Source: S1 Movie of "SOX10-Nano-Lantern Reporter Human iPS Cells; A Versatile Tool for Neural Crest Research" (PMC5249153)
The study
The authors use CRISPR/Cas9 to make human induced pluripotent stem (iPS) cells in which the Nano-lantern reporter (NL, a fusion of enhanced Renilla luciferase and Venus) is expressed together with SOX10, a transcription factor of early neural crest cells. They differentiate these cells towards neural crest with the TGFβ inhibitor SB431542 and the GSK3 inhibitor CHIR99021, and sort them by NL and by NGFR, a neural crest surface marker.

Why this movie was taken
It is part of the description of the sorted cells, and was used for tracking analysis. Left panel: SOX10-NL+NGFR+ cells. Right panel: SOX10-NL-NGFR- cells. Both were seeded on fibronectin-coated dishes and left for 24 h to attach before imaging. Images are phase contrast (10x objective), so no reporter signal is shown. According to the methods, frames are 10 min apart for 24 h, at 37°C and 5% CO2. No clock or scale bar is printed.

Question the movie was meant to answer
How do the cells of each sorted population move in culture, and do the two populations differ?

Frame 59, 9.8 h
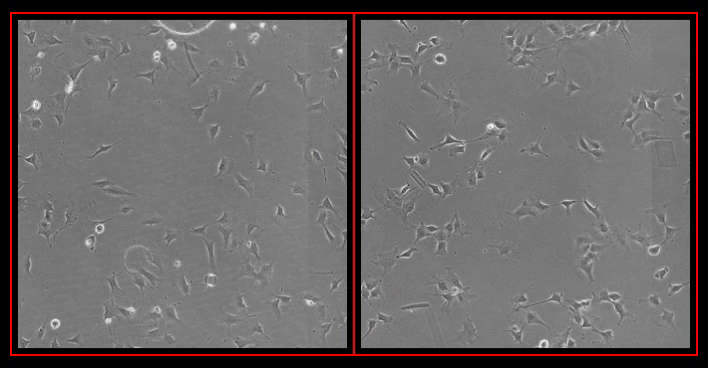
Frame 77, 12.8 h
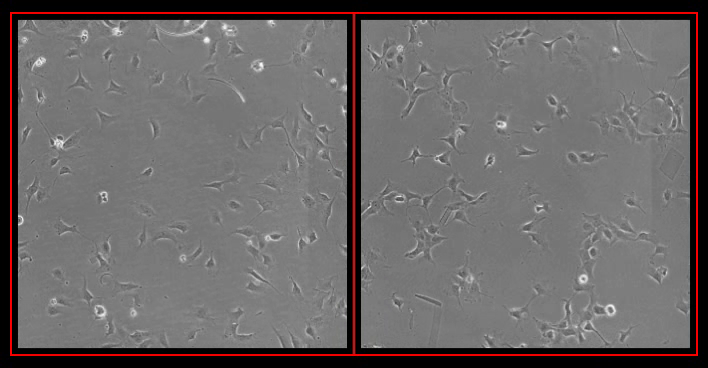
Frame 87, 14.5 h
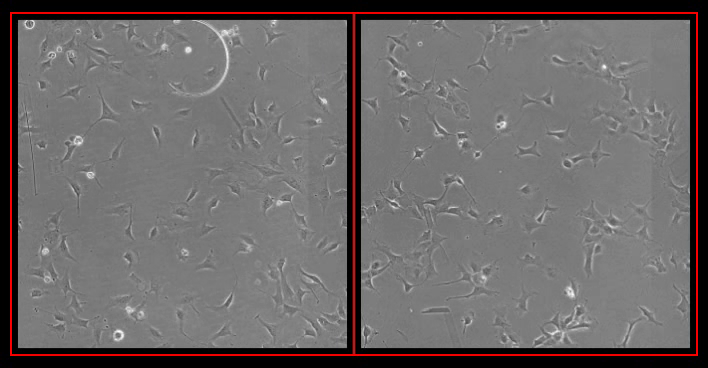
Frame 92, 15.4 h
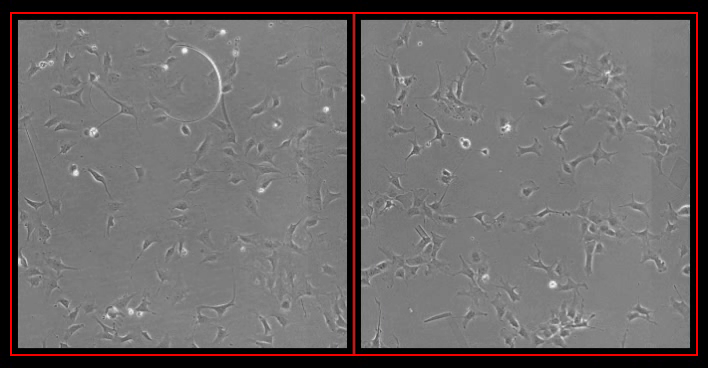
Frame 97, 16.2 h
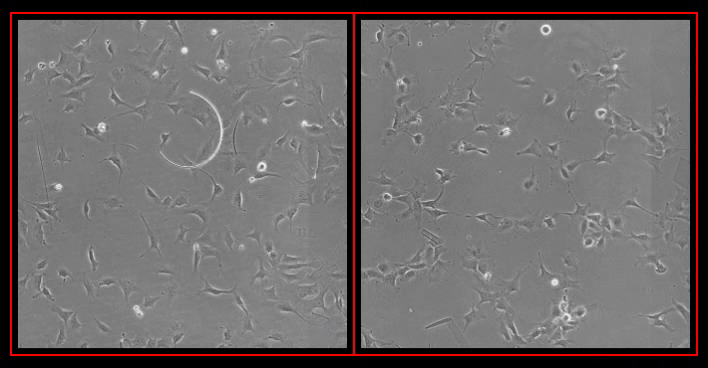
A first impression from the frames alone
Phase-bright bodies persist for many hours as passengers on changing crest-like cells. Seen: one bright body can be followed across the sampled frames from about 9.5 h, most securely from 12.3 h, to 24.0 h. It moves one way until about 18.4 h, then travels back, with different flattened cells touching or lying under it. A second bright body, from about 12.8 h to at least 21 h, also moves along a curved path with flattened cells beside or beneath it. A third bright body nearby shifts far less, so stage drift does not explain the paths. A mitotic cell here respreads within about an hour, so these are not ordinary divisions. Known: migratory neural crest cells can engulf dead cells in zebrafish embryos. Inference: the positive cells may hold, carry or try to engulf dying partners, handing them from cell to cell. Alternatively these are living, weakly adherent cells that crawl or hitch a ride. The earlier notes treated the pieces separately and did not follow the bodies through to the end.

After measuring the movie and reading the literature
Bright rounded cells travel beside crawling cells
In a culture of human neural-crest-like cells, two rounded bright bodies, possibly dying cells, stay intact for about 14 and at least 8 hours while moving beside or above flat crawling cells, and one appears to be towed for about two hours on a thin thread, but a wider test did not show that neighbours generally pull such bodies.

What cannot be said comes first. Whether the bright bodies are dead, bound or being engulfed is untested, because the movie is phase contrast only. The test of carrying that could be run gave mixed results. Across 13 long-lived bright tracks, bodies moved more with more material around them in 6 of 13, and towards that material in 3 of 13. Neither of the two named bodies moved more when more surrounded, and body 1 was, if anything, faster with the emptiest ring. That ring measure cannot see a cell lying directly underneath, so it weakens the claim without refuting it.

The first reader's observation does hold. Body 1 is a single object in all 87 frames from 57 to 143; two trackers agree within 1.4 px. It starts as a blebbing clump, goes about 100 px right, then about 65 px back. Body 2 forms when one of two adjacent cells rounds up and is secure for about 8 h, frames 80-128. One reference division in the field went from sphere to no longer bright in about three frames, so these are not ordinary mitoses. Stage drift is excluded: over frames 99-113 a third body stays within 2 px while bodies 1 and 2 range over 15-22 px.

The best evidence for carrying is one episode. At frames 85-98 a thin process joins body 1 to a flat cell 34-48 px away. The flat cell advances and the body follows, 12 of 13 steps towards it, 34 px along the line and 4 px across. When mostly only the thread touches, 4 of 5 steps point that way. A contractile process of the bright cell itself would look the same. The third body gives weaker support: nearly still when alone, moving later with cells on it, but also still at frames 100-104 and 122-124 with a cell adjacent.

Body 1 meets at least four companions in turn; body 2 may keep one. Neither is seen to be digested. Similar bodies occur in the negative field, so nothing ties this to crest identity.

The paper does not report it; S4 Fig plots only migration rates, from tracking of the first 12 h. The nearest paper I opened, PMC3312890, has non-migrating astrocytes dragging and engulfing dead cells. What is left as new is a single tow by a migrating crest-like cell. I judge passive carriage about 60% likely and self-movement about 30%. Annexin V, a DNA dye, a pH-sensitive corpse label, faster imaging and inert beads would decide.

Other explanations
1. Living, rounded, weakly adherent cells that move themselves or hitch: about 30%, raised after a check. For: body 1 moves 3.3 px per frame with the emptiest rings; body 2 shows short processes on both sides at frame 113, which may belong to a cell beneath; the thread may be the bright cell's own process. Against: body 1 does not respread in 14 h; body 3 is nearly still when alone.
2. Stalled efferocytosis (neighbours recognise and try to engulf the body): about 20% for at least one body, overlapping with the best explanation. For: long contact; known in other non-professional phagocytes. Against: neither body 1 nor body 2 is seen to shrink or vanish into a cell while followed.
3. Body 2 and its partner are sisters joined by a bridge after a failed division: about 10%. For: two-lobed stage at frames 77-78. Against: two cells before and two after.
4. Drift or flow in the medium as main cause: about 5%. For: fibres and rings float through, and body 3 jumped 12 px once at frames 98-99, coinciding with a cell's arrival. Against: body 3 otherwise stays within 2 px while bodies 1 and 2 move.
5. Track joins several objects: under 5% for body 1, under 10% for body 2 to frame 128, open afterwards.

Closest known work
PMC3312890 (passages opened), the nearest: in phase-contrast time-lapse, astrocyte processes adhere to dead cells, drag them to the cell body, and astrocytes engulf them. Same: a non-professional phagocyte pulling a corpse by a process. Different: those astrocytes do not migrate and do take up corpses. Left as possibly new: a migrating crest-like cell towing a whole rounded cell for about 2 h, 1 episode. 
PMC10276914 (passages opened): human iPSC-derived astrocytes keep corpses undegraded for days and pass ingested tau between cells; not whole external bodies. 
PMC6796833 (passages opened): NIH3T3 cells engulf dying peers; no carrying in the passages read. 
PMC5712531 (passages opened): review, fibroblasts, endothelial and epithelial cells can engulf apoptotic cells. 
PMC6987110 (abstract only): satellite glia use Jedi-1 to clear apoptotic neurons. 
The zebrafish report of crest cells engulfing dead cells, named by the first reader, was not found in three searches. None of the ten searches found human crest-like cells carrying rounded cells; that is a limited search.

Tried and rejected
Whole-field phase correlation gave near-zero drift but is probably dominated by the fixed frame and shading. Local high-pass registration was noisy, with apparent shifts of several px in one window where cells moved, and is not used. The first blob list included the panel border and was replaced. The step-direction permutation p and the body 3 rank test are not used as evidence: steps are correlated, and frames 99-104 had been left out. Wider test: contact-linked speed 6 of 13, motion towards the neighbour 3 of 13; the general claim that neighbours pull the bodies was dropped. Left-right difference (11 against 5) not read as biology. A handoff of body 2 at frames 90-91 was looked for and not supported.

